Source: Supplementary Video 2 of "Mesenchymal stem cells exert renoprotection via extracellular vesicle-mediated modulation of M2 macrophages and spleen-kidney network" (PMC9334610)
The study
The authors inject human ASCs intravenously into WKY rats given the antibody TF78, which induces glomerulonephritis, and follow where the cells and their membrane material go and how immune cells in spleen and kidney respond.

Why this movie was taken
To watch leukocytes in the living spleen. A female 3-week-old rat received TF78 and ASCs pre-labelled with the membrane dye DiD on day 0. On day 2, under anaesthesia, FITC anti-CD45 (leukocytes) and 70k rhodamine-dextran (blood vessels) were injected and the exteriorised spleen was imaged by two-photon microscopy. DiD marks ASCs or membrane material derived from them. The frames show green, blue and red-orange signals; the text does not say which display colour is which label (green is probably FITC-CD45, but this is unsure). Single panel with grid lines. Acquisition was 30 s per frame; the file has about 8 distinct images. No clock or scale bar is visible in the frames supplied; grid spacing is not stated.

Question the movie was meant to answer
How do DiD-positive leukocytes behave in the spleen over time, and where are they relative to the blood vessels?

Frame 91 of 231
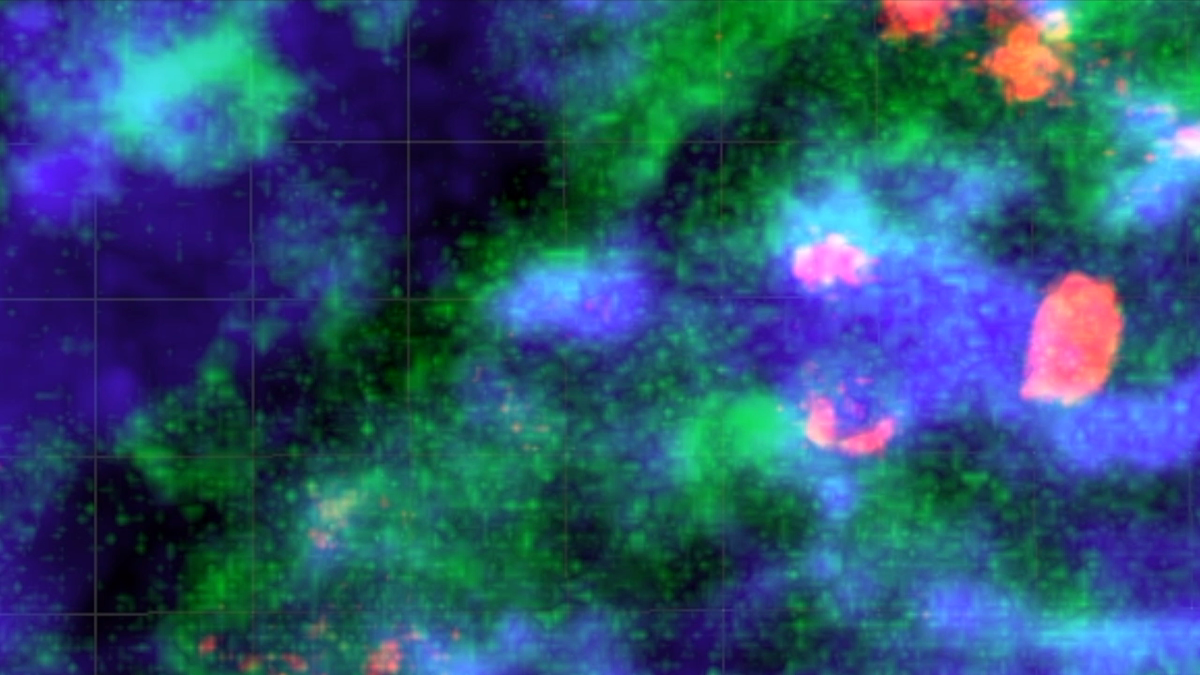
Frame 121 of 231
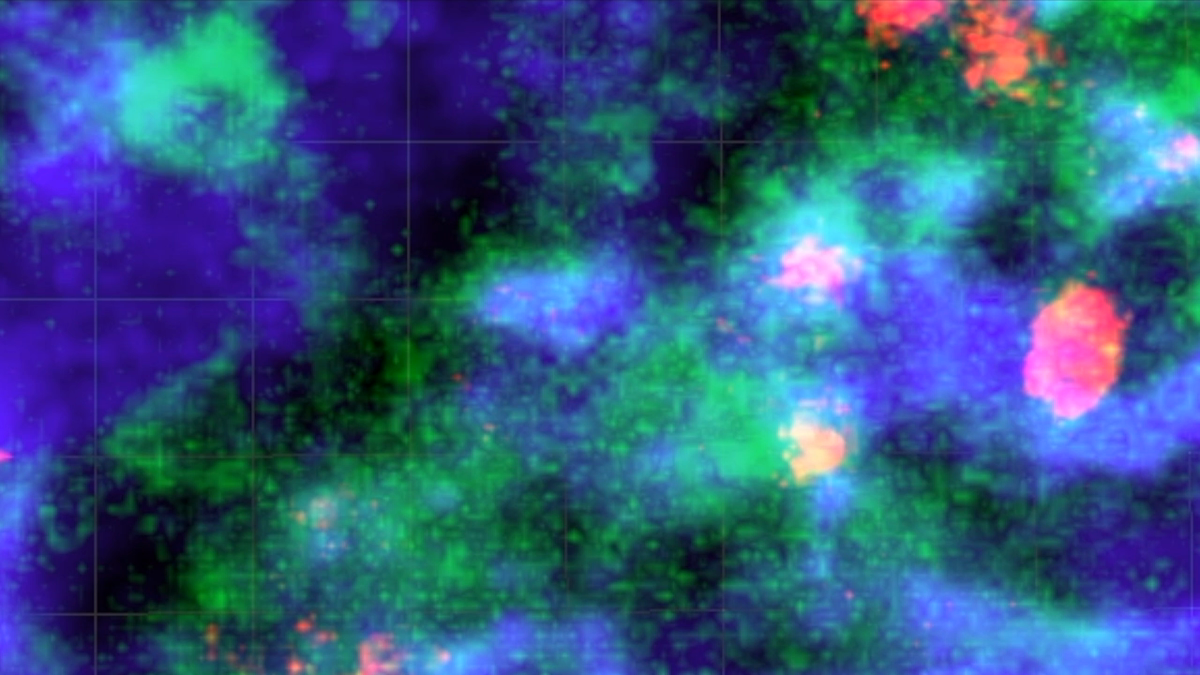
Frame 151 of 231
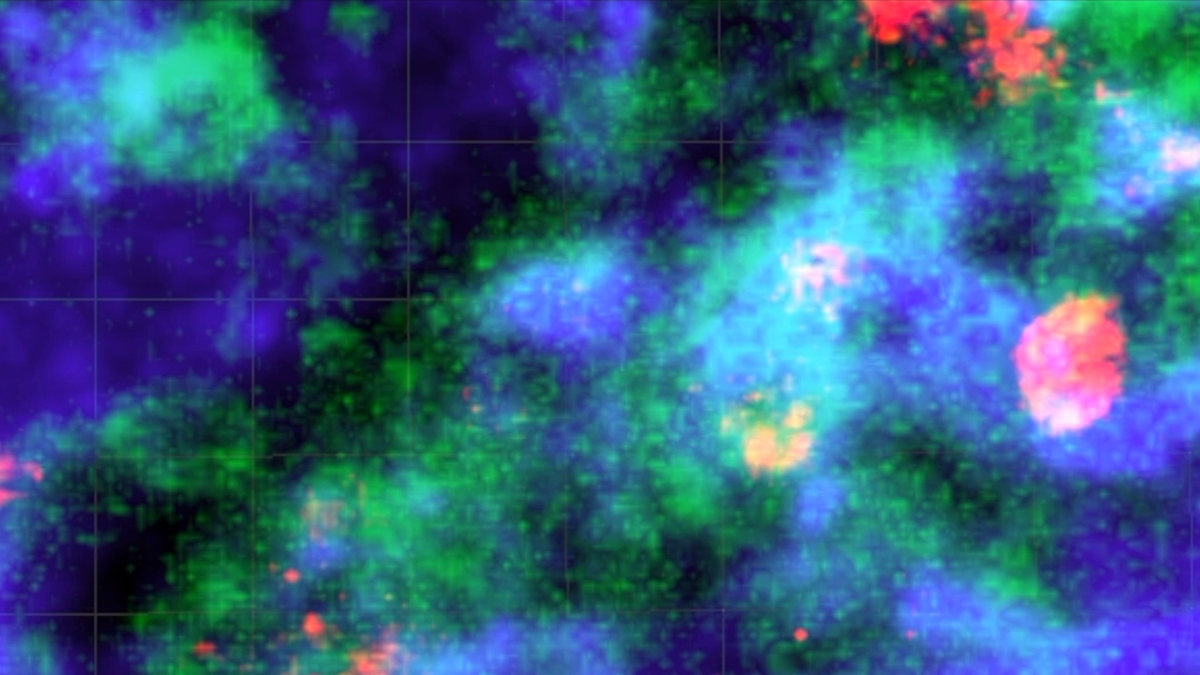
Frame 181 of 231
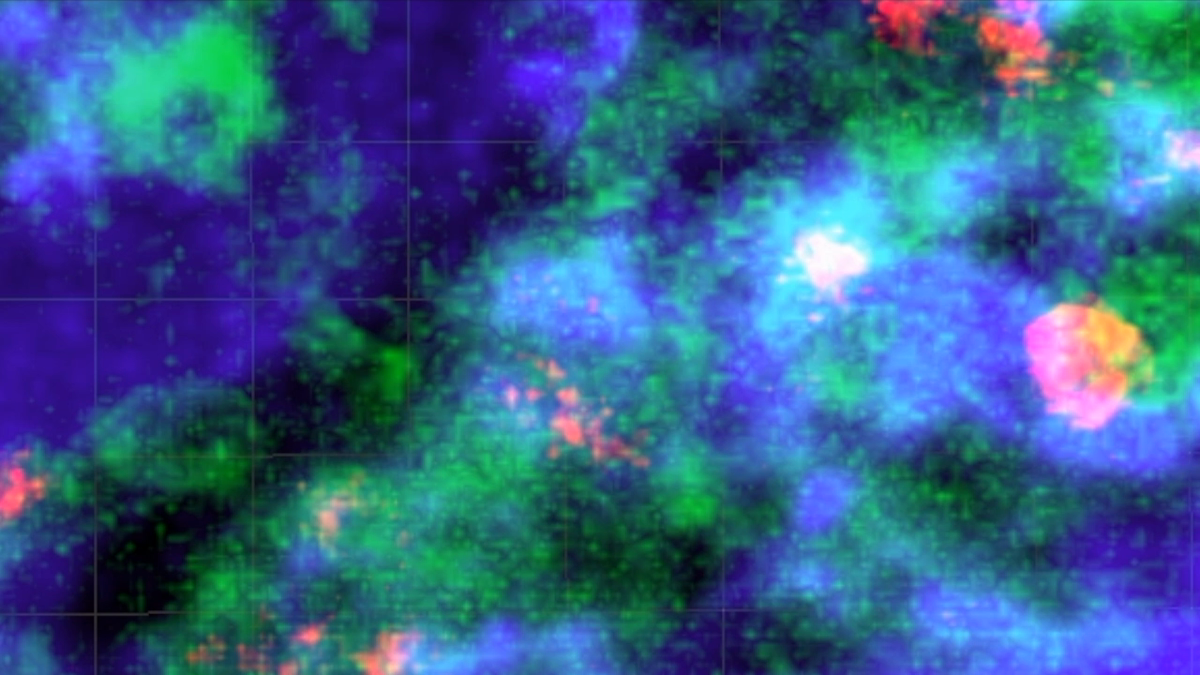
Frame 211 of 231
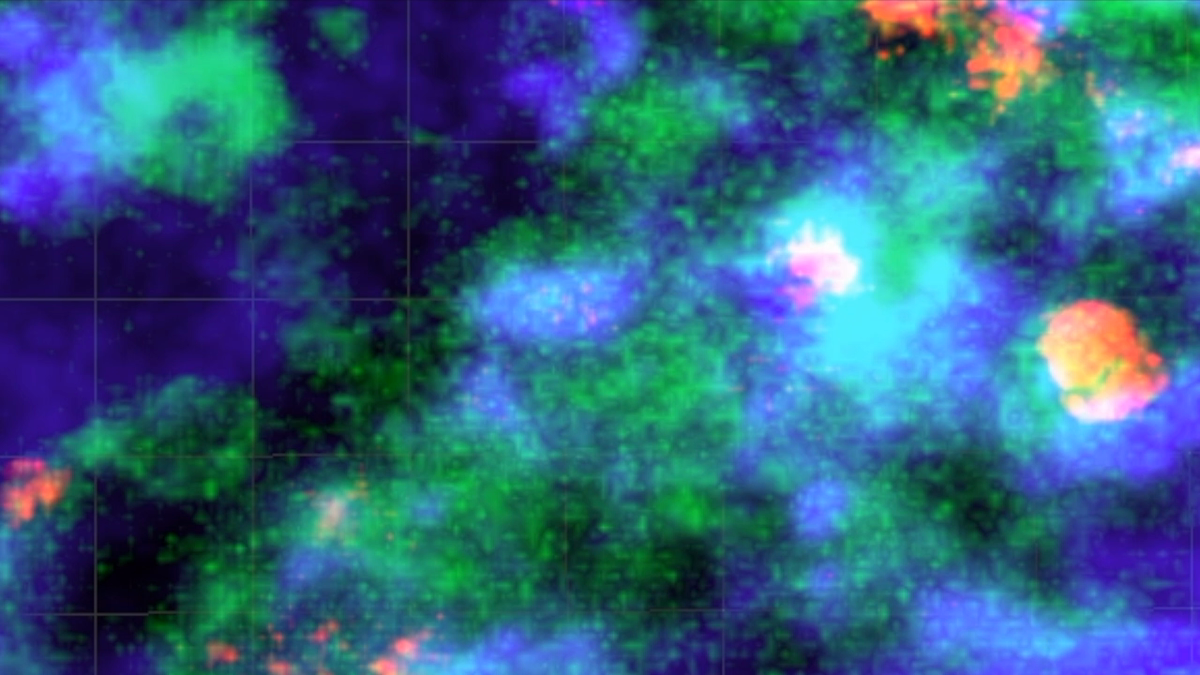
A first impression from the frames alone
A cleft in the dense body coincides with two halves of different marker composition, then the dextran-like overlap is largely lost. Frames: by 181 a narrow DiD-poor line crosses the body. The half facing the core carries more of the presumed dextran signal and the far half more of the presumed CD45 signal. By 211 most of the body overlaps CD45 and the dextran overlap is much weaker. From 91 to 151 the body looked more uniform. Inference: a composition boundary lying along the cleft suits two apposed cells, or a leukocyte wrapping or nibbling an ASC-derived body, better than one cell merely folding. If it is an ASC or a large remnant, this could be the membrane hand-off the study is about. A leukocyte passing above or below would look similar.

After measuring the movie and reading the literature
Dye-filled body cracks; colour halves are mostly overlap
In a living rat spleen, one small body full of stem-cell dye develops a crack late in the movie, but its coloured halves mostly match the vessel and leukocyte seen around it, so they do not show that two cells are exchanging membrane.

The tests that would decide the first reader's idea cannot be run: there is no depth, no unclipped dye signal, no human-cell or macrophage marker, and no second spleen movie. Everything below is about one body in one movie of eight distinct images. The paper's figure gives blue as dextran, green as CD45 and red as DiD.

The body is about 6 micrometres by my estimate from the figure's scale bar, far smaller than the spread stem cell in Movie 1. A remnant, an apoptotic piece, or dye packed in a leukocyte are all possible.

A cleft is seen clearly in two of eight images and faintly in a third: dim interior pixels number 33, 235 and 734 at the end, against 0-18 before. It is diagonal and travels with the body. Gaps as such are not special, since other dye clusters are gappier; the change from solid to split is.

The cleft is not shown to be a composition border. CD45 is equal on its two sides in both images (0.73 and 0.71; 0.90 and 0.90), whichever display colours are assumed. Dextran does differ at 211 (0.15 and 0.46), but unlabelled tissue just outside differs likewise (0.40 and 0.79), and 8% of random masks match it. The striking two-colour split at 181 runs about 100 degrees away from the cleft normal and follows the gradient outside the body. That meets the reader's own refutation condition.

The late dextran loss is unusual (1.2% of masks) but also occurs in the CD45 halo beyond the body. The simplest account is a leukocyte-sized cell coming into the line of sight.

Three measurements go against pure overlap. Body dextran is below its surroundings in all eight images. Green inside and outside correlate only weakly before 181. At 211 the cleft is greener and less blue than its flanks (3.5% and 1.6% of null placements), though not at 181 (22% and 89%). Red hiding other colours in the rendering could cause the first and third; so could a leukocyte process within the gap. Engulfment therefore stays open, but untested.

The source paper shows this body in Fig. 7g unmarked, arrows another cluster, and omits the last image; it already classes some spleen cells as containing phagocytosed stem-cell material. Fragmentation of a dying human MSC and uptake by leukocytes was filmed in mouse marrow in 2013. What is left as new is at most a candidate case in spleen, n = 1. The composition boundary as claimed is mainly overlap.

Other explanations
1. Two apposed cells meeting at the cleft (first reader). For: two pieces at 211; blue half-difference 0.15 / 0.46 (8% of null). Against: CD45 equal on both sides in 2 of 2 images; the 181 border is about 100 deg from the cleft; the same contrast lies outside. About 0.1.
2. A leukocyte engulfing or nibbling the body. For: CD45 patch over 66% of the body; cleft greener and less blue than flanks at 211. Against: at 181 that excess is ordinary (22% of null); 1 image only; a passing cell in z looks the same. About 0.25, not excluded.
3. A lobed body rotating or drifting in z. For: its outline changes and it moves down about 67 px . Against: the gap grows over three images. About 0.3.
4. Scan or motion artefact. For: comb-like edge at 151. Against: diagonal, present in two separate images. About 0.08.
5. Bleaching or falling DiD that unmasks old structure under the clipping. For: display clipped; other DiD clusters are gappy. Against: most of the body stays saturated. Not testable; about 0.1.
Rivals 2-5 concern the cause of the cleft and can coexist with overlap as the cause of the colours.

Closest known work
PMC3625565 (opened), nearest: intravital two-photon imaging in mouse marrow; a dying labelled human MSC breaks into large fragments over 40 min, LysM+ phagocytes take them up, and one debris-carrying cell goes to a vessel. Same: fragmentation of dye-loaded MSC among leukocytes in a living lymphoid organ. Differs: marrow, mouse, genetic phagocyte marker, longer series. Left as new here: at most the spleen site, in one body, with cause untested.
PMC9334610 (source, opened): phagocytosed ASC material in CD45+ spleen cells, static.
PMC3458305 (opened): no viable infused MSC recovered beyond the lungs; label elsewhere is probably debris or phagocytosed MSC.
PMC9512818 (opened): macrophages engulf dying MSC; cites fragmented MSC with monocytes-macrophages in liver.
PMC10433682 (opened): monocyte efferocytosis of MSC in vitro.
PMC8850298 (abstract only): trogocytosis review.

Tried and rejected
Inside/outside means alone were insufficient, so half splits, gradient directions, angular profiles and random-mask nulls were used (crashes in 16, 17, 22 were out-of-range frames or indices, rerun in 22 and 26). Changing the assumed red display colour did not alter the half result. Body-specific dextran exclusion as the cause of the late loss was rejected because the halo loses a similar amount. Global drift was rejected as the cause of the body's downward motion: the landmark moves mainly sideways by about 6-8 px at three steps. Gap fraction was rejected as a specific sign of splitting: other DiD clusters are gappier. Eight literature searches found no spleen counterpart.

